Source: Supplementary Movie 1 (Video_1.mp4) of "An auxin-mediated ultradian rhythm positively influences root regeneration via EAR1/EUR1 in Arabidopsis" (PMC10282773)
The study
The authors cut leaves from Arabidopsis thaliana plants, follow gene promoter activity over days with firefly luciferase reporters, and ask how this relates to the formation of new roots by cut leaves.

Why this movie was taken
To compare reporter activity in a leaf still on the plant (top, "Attached leaf") and a leaf cut off at its petiole (bottom, "Detached leaf"). The file has no descriptive caption; from the text and labels, the reporter is most likely ORE1::LUC (promoter of ORE1, a leaf-ageing gene) in otherwise wild-type plants, probably 3rd or 4th rosette leaves of 21-day-old plants. The signal is luminescence, shown as a tilted, false-coloured surface; height and warmer or whiter colour probably mean more light, but no colour key is given. General method: luciferin supplied, continuous white light, 22°C, one 5-min exposure every 30 min. The printed clock runs from 1 d 00 hr to 3 d 11 hr; its zero point is not stated. No scale bar.

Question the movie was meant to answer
Where in each leaf is the promoter active, how does this change over time, and do attached and detached leaves differ?

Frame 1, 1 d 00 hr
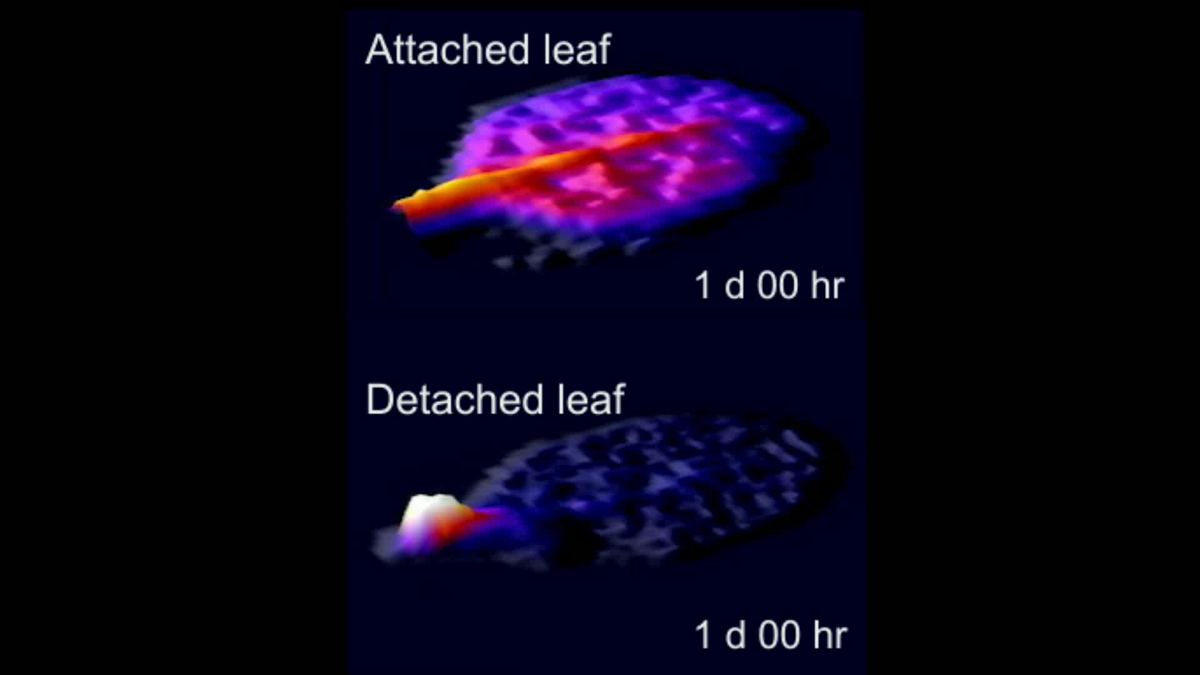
An Arabidopsis leaf is normally a source organ: mesophyll in the blade fixes carbon, while the veins, midrib and petiole carry sugar and auxin toward the stem and bring in water and root-derived cytokinin. Cutting the petiole breaks that exchange and wounds its cells. In other work, auxin made in the blade then builds up in the vasculature near the cut, where competent cells found new roots (PMC5301932). The reporter here is probably ORE1::LUC. ORE1 is a NAC transcription factor that, with age and ethylene signalling, drives chlorophyll breakdown and nutrient salvage. Luciferase light reports promoter output, though it also depends on luciferin, ATP and oxygen, and does not show ORE1 protein, which other regulation can limit. The experiment asks where cutting redirects this ageing programme.

The attached leaf runs the promoter strongly along its petiole and midrib, with moderate patchy activity across the blade, more on one side of the midrib. In the image shown for the detached leaf, activity is concentrated in a steep peak in the petiole, near the cut end, and the blade is almost silent. That would suggest a local response to wounding or blocked transport rather than ageing of the whole leaf. One image cannot establish it: no earlier state is shown, and the next exposures must show the same pattern before this counts as the leaf's starting condition.

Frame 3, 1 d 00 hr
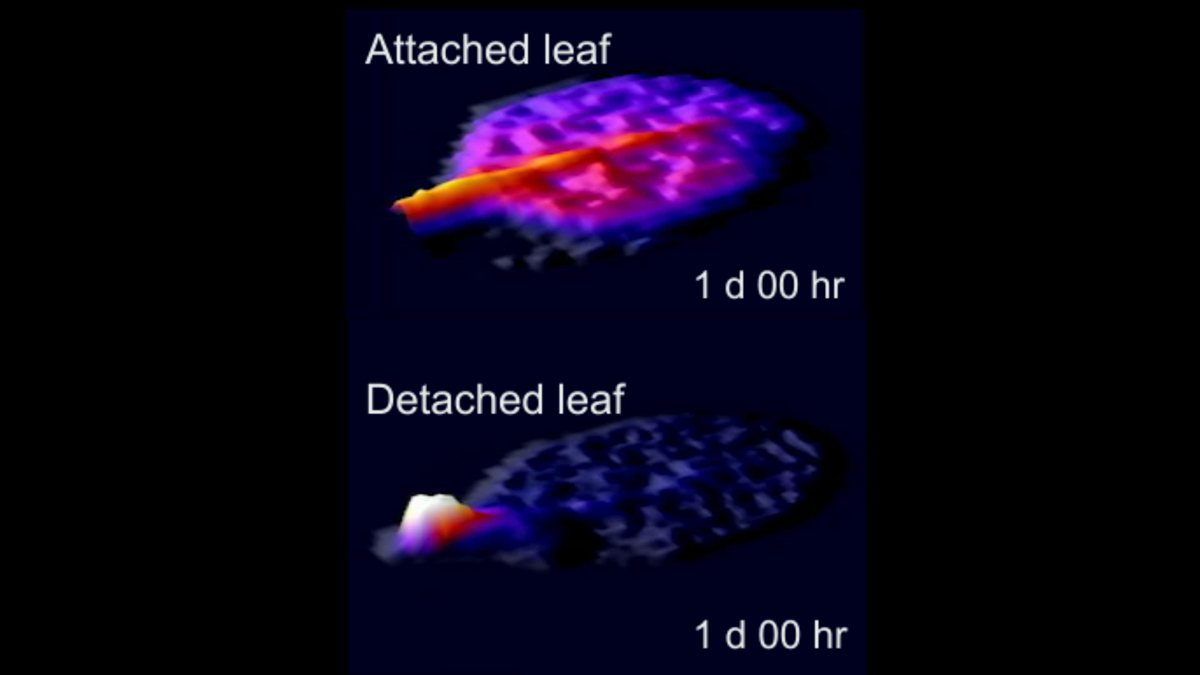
Neither leaf tells us anything new here, because each panel still shows the same single image: the attached leaf's activity along the petiole and midrib with patchy blade output, and the detached leaf's peak in the petiole near the cut. The clock still reads 1 d 00 hr. Independent exposures of living tissue would differ at least slightly through photon noise, so this is one exposure held on display, and the lack of change says nothing about whether either response is stable. In particular, the steep petiole peak and dim blade of the detached leaf still rest on one image, so how and when that peak was built up cannot be judged.

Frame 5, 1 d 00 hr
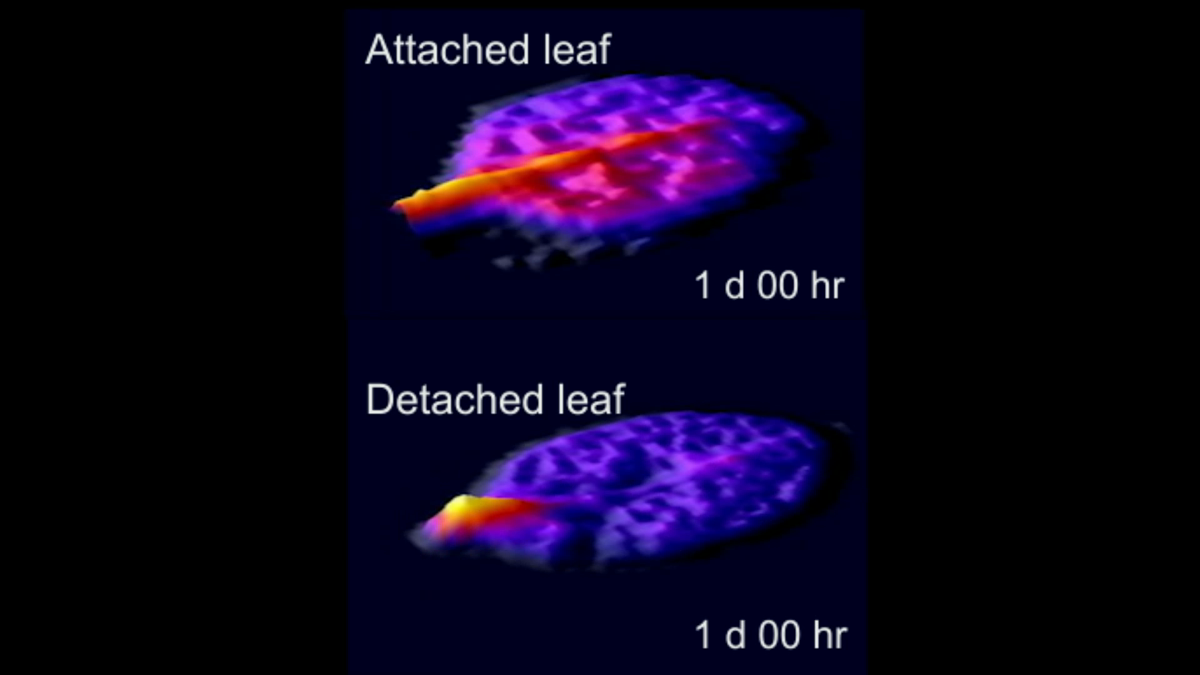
The detached leaf now shows a different state in every part at once: a lower, narrower petiole peak near the cut, a blade more than twice as bright on the display scale, and a visible stretch of distal midrib. No plausible regulation of the promoter does this between two exposures, because luciferase must be made or lost first, and here the petiole falls while the mesophyll rises and the pattern of blade patches changes too. The jump is therefore best read as a splice: the opening detached image probably does not belong at this time, and the series starts here. The attached leaf stays identical and both clocks still read 1 d 00 hr, which fits an editing fault in one panel only.

From this start, the detached leaf is active in three places: most strongly in petiole cells near the cut, with a shoulder along the petiole toward the blade, then a distal stretch of midrib, and more weakly in patches across the blade. The summit sits below the top of the display range, so each exposure is not being scaled to its own brightest point and later gains can be read as gains. Compared with the attached leaf, whose petiole and midrib are active along their whole length, activity is already concentrated near the cut.

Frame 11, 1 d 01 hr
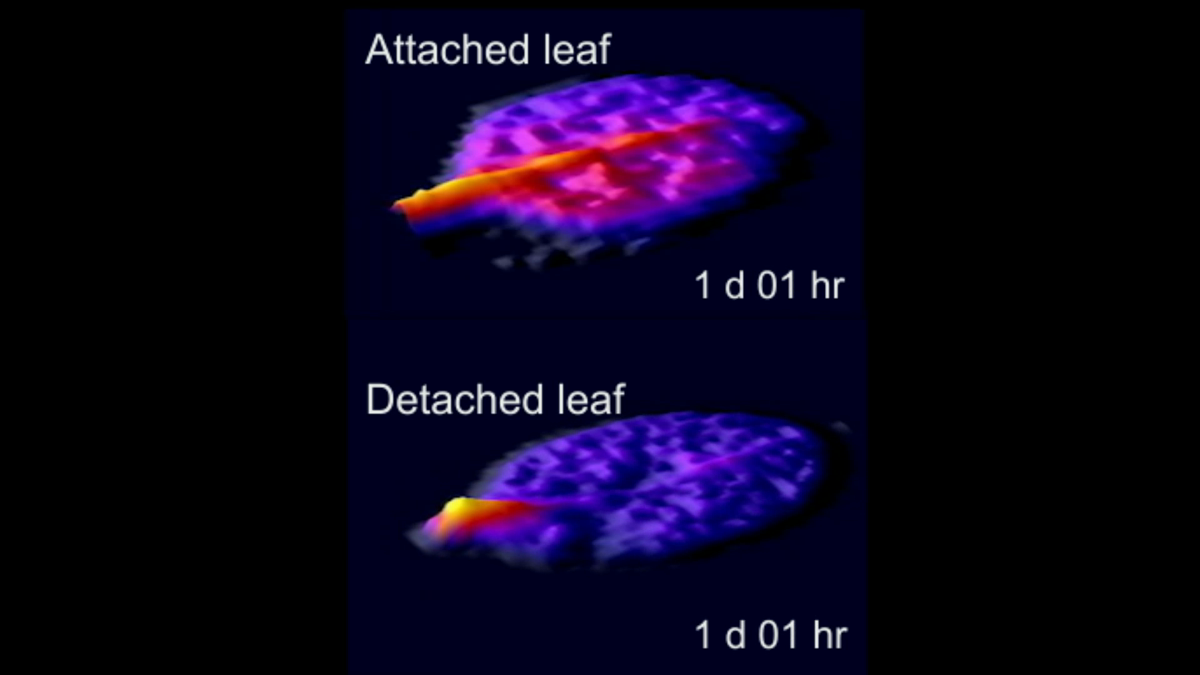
The detached leaf keeps its spatial programme over this short interval: petiole cells near the cut remain the main site of reporter output, and a weaker distal midrib stretch persists. Most blade patches also keep their places from one exposure to the next, with only their edges flickering, so they largely mark fixed differences across the leaf, in mesophyll promoter output, luciferin supply or light escaping the tissue, with photon noise on top.

The petiole summit strengthens a little near the cut, while the shoulder along the petiole and the blade both weaken, by roughly a tenth on the display scale. A blade that fades slightly, with no front advancing from the petiole, gives no support to luciferin still spreading through the veins. The changes are small, and either promoter output or luciferin use could cause them.

The attached leaf shows the same pattern down to its finest patches even though its clock has reached 1 d 01 hr. Independent exposures of living tissue should differ at least slightly, so this is a held image and cannot show that its promoter activity is stable.

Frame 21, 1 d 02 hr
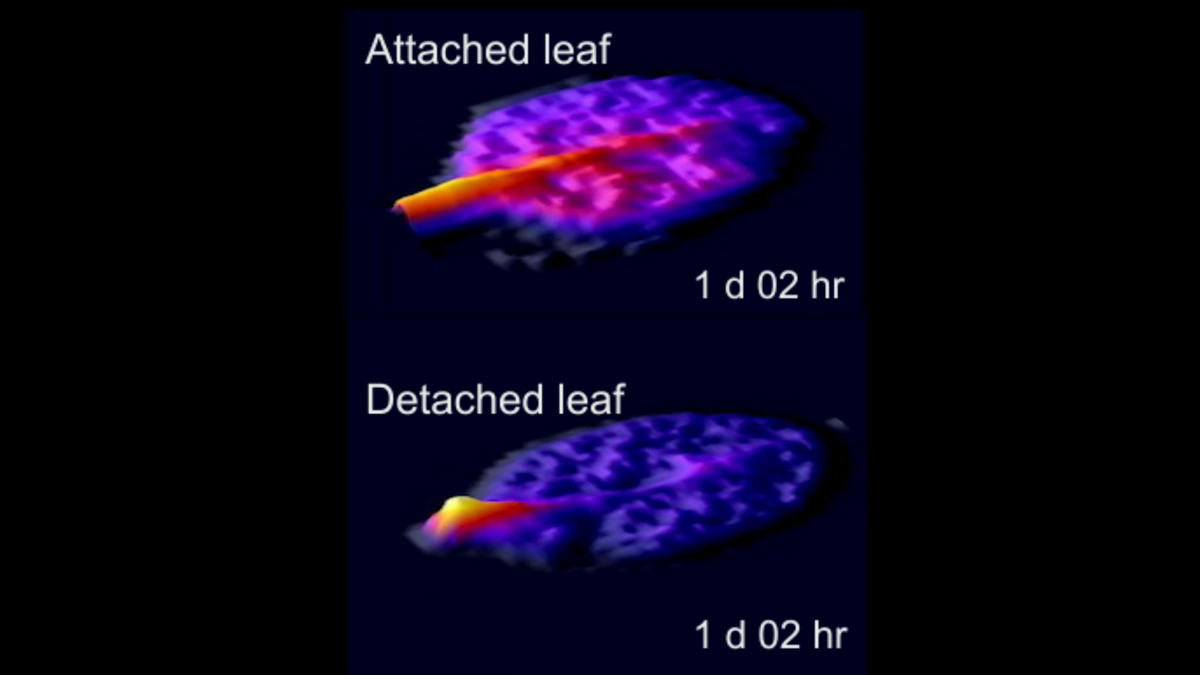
Petiole cells in the detached leaf are beginning to raise their output: the summit near the cut brightens and its cut-facing flank strengthens, while the shoulder toward the blade stays at the low level it has just reached. The gain is small but appears in separate exposures. It could be the first luciferase from a promoter responding to the wound, or better luciferin supply near the cut. A faint ridge joins this source to the brighter distal midrib, which supports activity in or around the main vein. The blade fades slightly further, so a spreading ageing response is not evident.

The attached leaf can now be judged, because its image has been renewed. Strong output persists along the petiole, while the distal midrib and tip weaken slightly. Many of its blade patches return in the same places, and one half of the blade stays brighter, so these are lasting differences rather than photon noise alone. They could reflect uneven promoter activity, luciferin supply or leaf tilt.

The two panels do not renew at the same rate: by the printed clock, the detached image changes about every 20 minutes and the attached one about every 40, neither matching the stated half hour, so intervals read from the clock may be off.

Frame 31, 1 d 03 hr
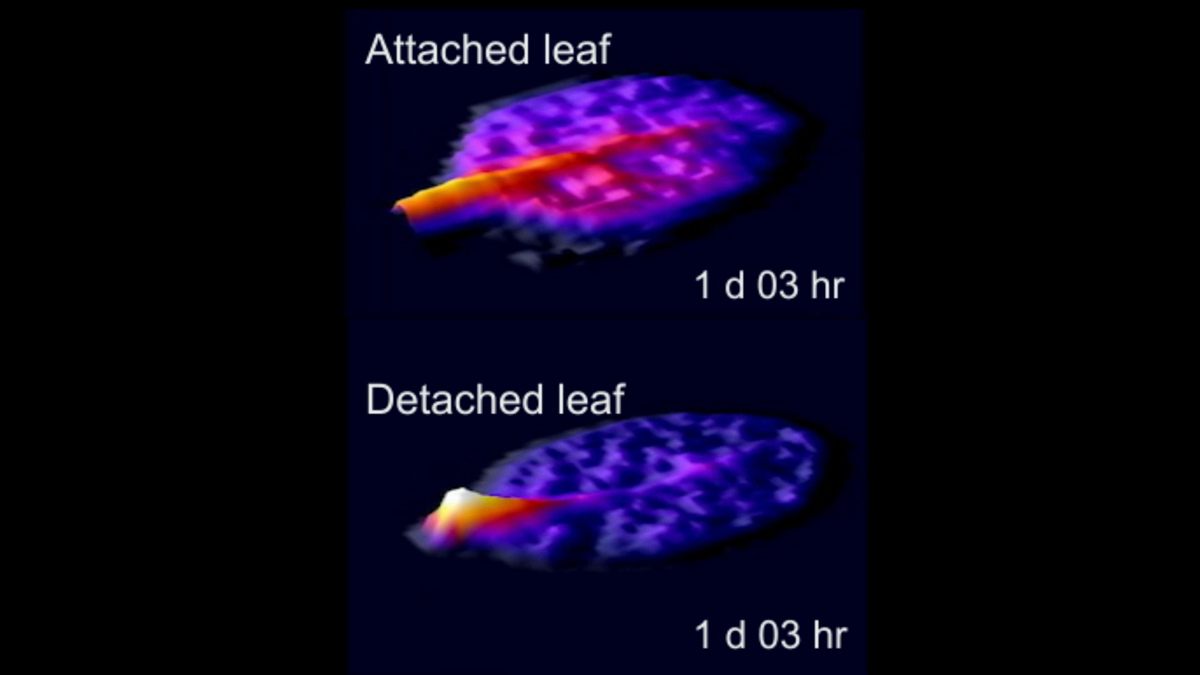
Petiole cells in the detached leaf are raising their reporter output clearly. The peak near the cut grows taller and reaches the top of the display range, and its shoulder strengthens along the petiole and proximal midrib toward the blade base. Because the summit sat below that ceiling in the preceding exposures, the rise is not produced by rescaling each image. The distal midrib roughly holds its level. The blade's patches keep their places and the blade as a whole does not gain, so the increase is local.

A gradual, local rise over an hour fits luciferase accumulating from a promoter already switched on. Ethylene signalling, through EIN3, activates the ORE1 promoter directly (PMC4106440), and ABA also regulates ORE1 (PMC6001512), so wound-derived ethylene or stress signalling at the cut could drive it, perhaps with sugar or auxin trapped there. Better local luciferin supply remains possible.

The attached leaf keeps its petiole and midrib output nearly level, so the increase is specific to the detached leaf here.

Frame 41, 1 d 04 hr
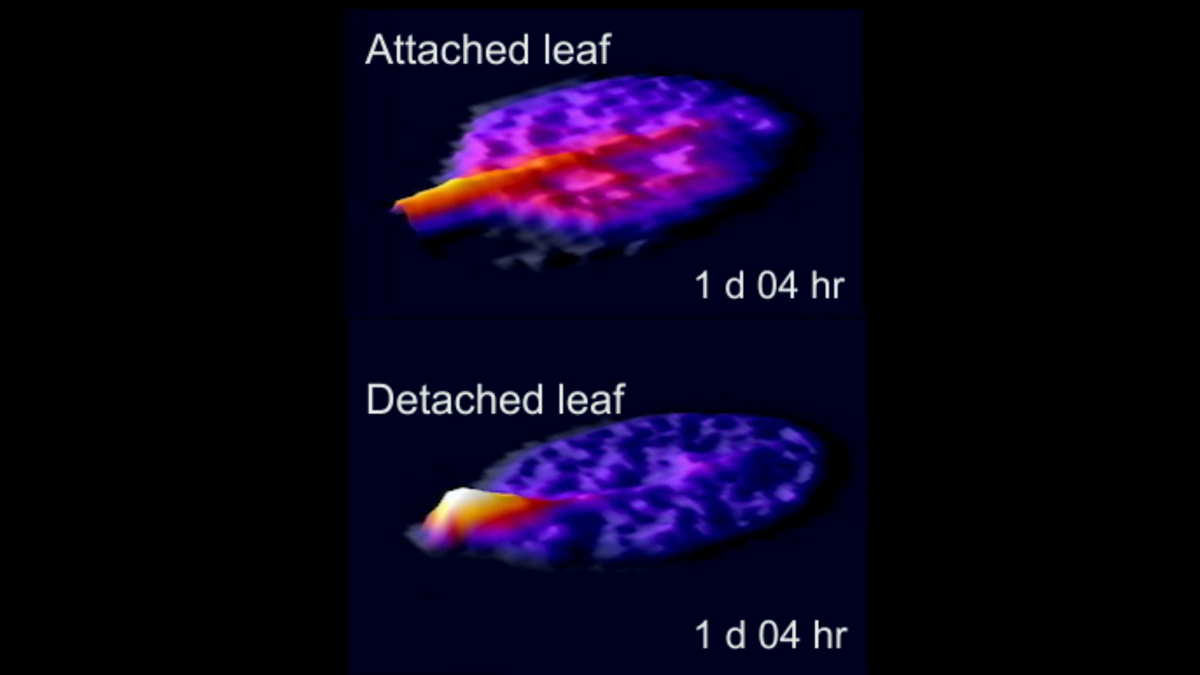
Petiole cells in the detached leaf sustain the rise, but it now shows mainly as spread: the brightest crest widens both toward the blade base and toward the cut while its height barely changes. More petiole tissue along the main vein may be reaching high promoter output, perhaps because a wound or trapped-transport signal extends beyond the cut cells. The summit is at the top of the display range, which could hide further increase there, so a levelling promoter cannot be inferred. On the blade side the gain slows by the end of the interval, so that spread still needs to persist.

The distal midrib and blade show no matching gain, so this is still a petiole-centred response rather than ageing spreading through the leaf. In the attached leaf, petiole output stays level. The blade beside its midrib gains only about two per cent, with most patches in the same places, so I would not call this induction.

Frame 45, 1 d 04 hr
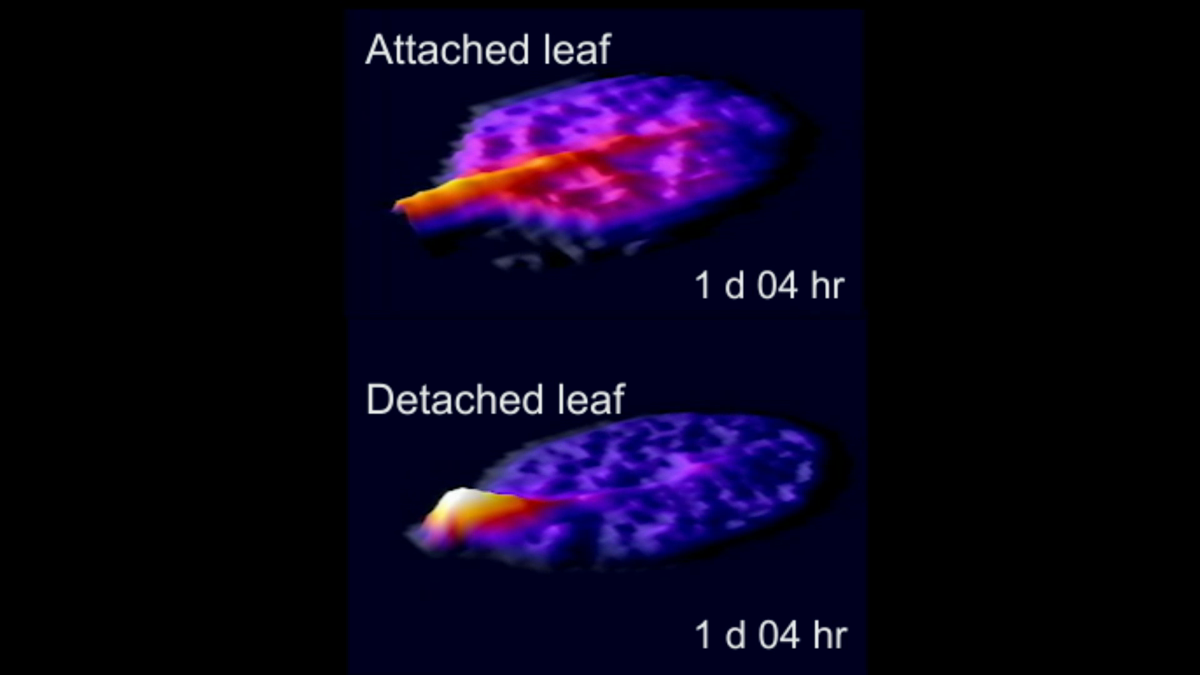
Petiole cells in the detached leaf still give high output, but the two flanks of the peak now part ways: the cut-facing flank gains again, while the shoulder toward the blade base stops growing and begins to slip, by a few per cent within one exposure. The blade-side spread has therefore passed its crest for now, whereas recruitment or luciferin supply next to the cut continues. The step is short and the summit is at the display ceiling, so neither a plateau nor a decline of the promoter itself can be claimed there. The distal midrib and blade hold their levels.

In the attached leaf, the petiole and midrib remain steady. The patches beside its midrib mostly keep their places, with some flicker at their edges, and that half of the blade stays brighter, so the unevenness belongs to the leaf or its substrate supply rather than to photon noise alone.

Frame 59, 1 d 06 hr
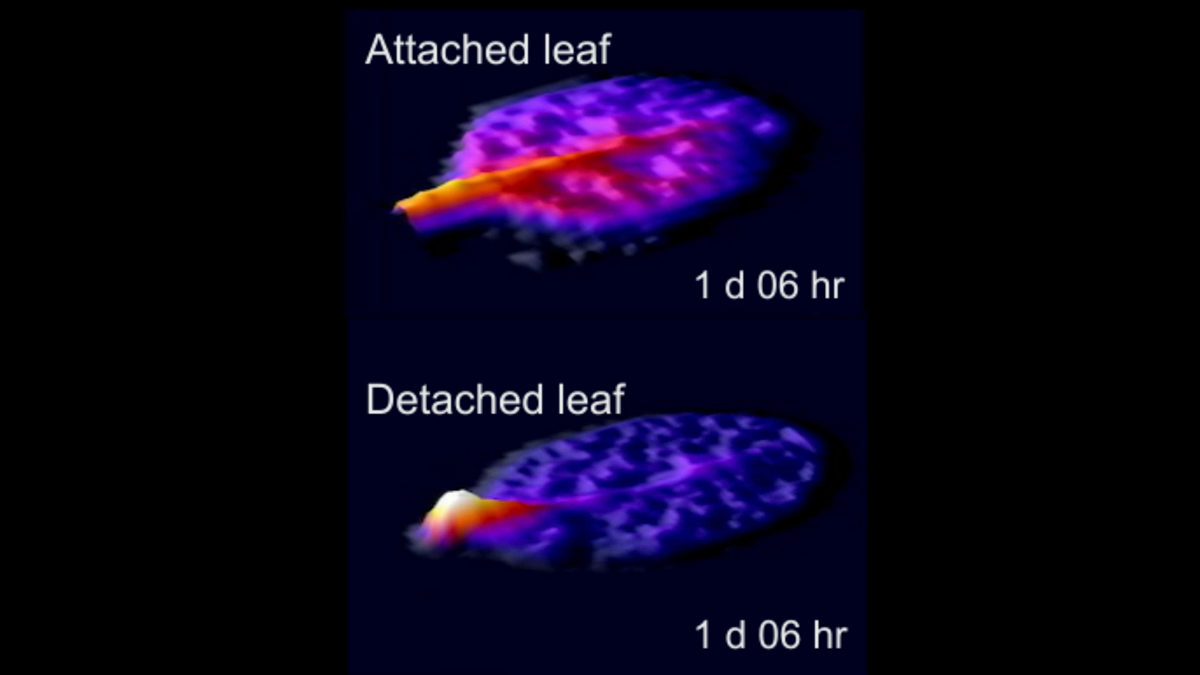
Petiole cells in the detached leaf are confining their reporter output toward the cut. The summit and the cut-facing flank stay high, but the shoulder running along the main vein toward the blade base weakens through successive exposures over about an hour and a half. The earlier spread was therefore temporary, so it should not be read as the start of an ageing front moving into the blade.

In plants, luciferase activity with luciferin present is short-lived, with a reported half-life below about six hours, and in mammalian cells it is shorter still at high luciferin and far longer at low (PMC5117186), so this pace allows reduced promoter output in the shoulder cells. A wound or ethylene pulse fading with distance, while the cut zone stays stimulated, could cause it. Falling luciferin, ATP or oxygen could too. The blade and distal midrib also slip, by roughly a tenth, so part of the change may be shared by the whole detached leaf rather than local to the shoulder.

The attached leaf's petiole and midrib stay near their level, so this contraction belongs to the detached leaf.

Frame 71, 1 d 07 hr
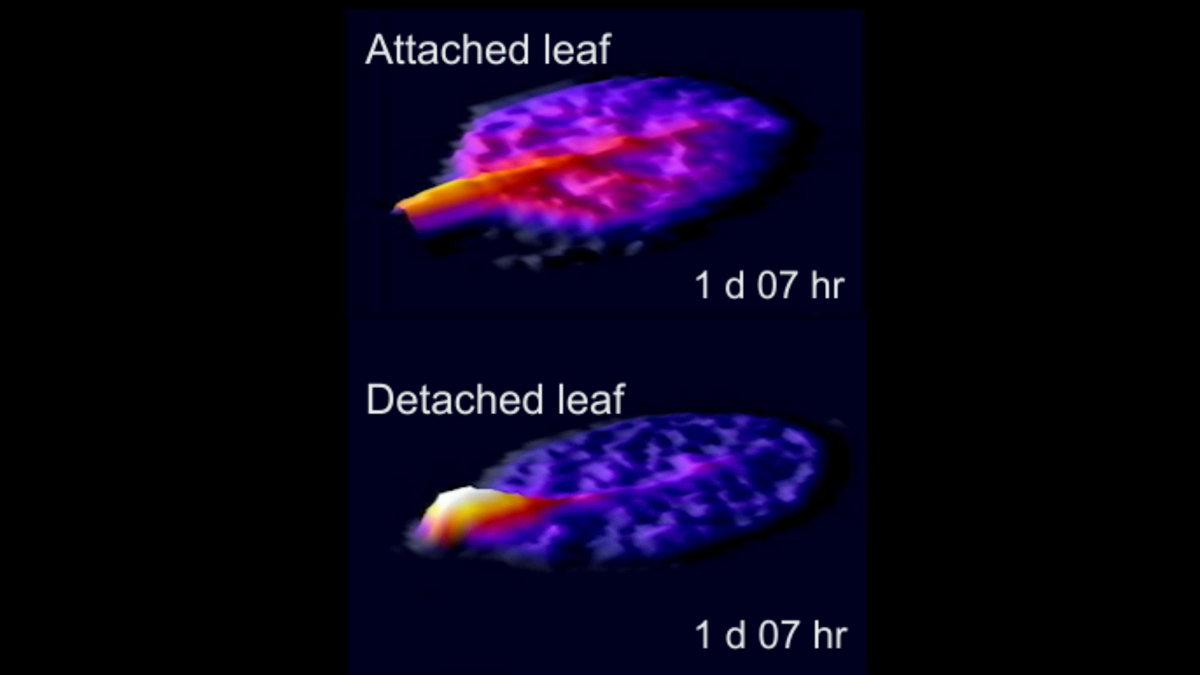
Petiole cells in the detached leaf are extending strong reporter output toward the blade again. The summit keeps about the same height, but the shoulder brightens steadily through four exposures, to above its earlier crest, and the proximal midrib gives a stronger, more continuous signal. The contraction toward the cut was therefore temporary, which weakens the idea of a single wound or ethylene pulse steadily fading with distance.

The cut zone behaves as a lasting source, with its cut-facing flank still gaining, while output in the neighbouring vein and petiole rises and falls over hours. Renewed promoter activity, perhaps from stress signals or trapped sugar and auxin, could add luciferase there. A reversal this quick could also come from changing luciferin, ATP or oxygen supply, or from slight petiole bending. The distal midrib recovers slightly and the blade's patches keep their places with no clear gain, so ageing is not visibly spreading into the mesophyll.

The attached leaf's petiole and midrib stay nearly level, making a shared change in conditions less likely.

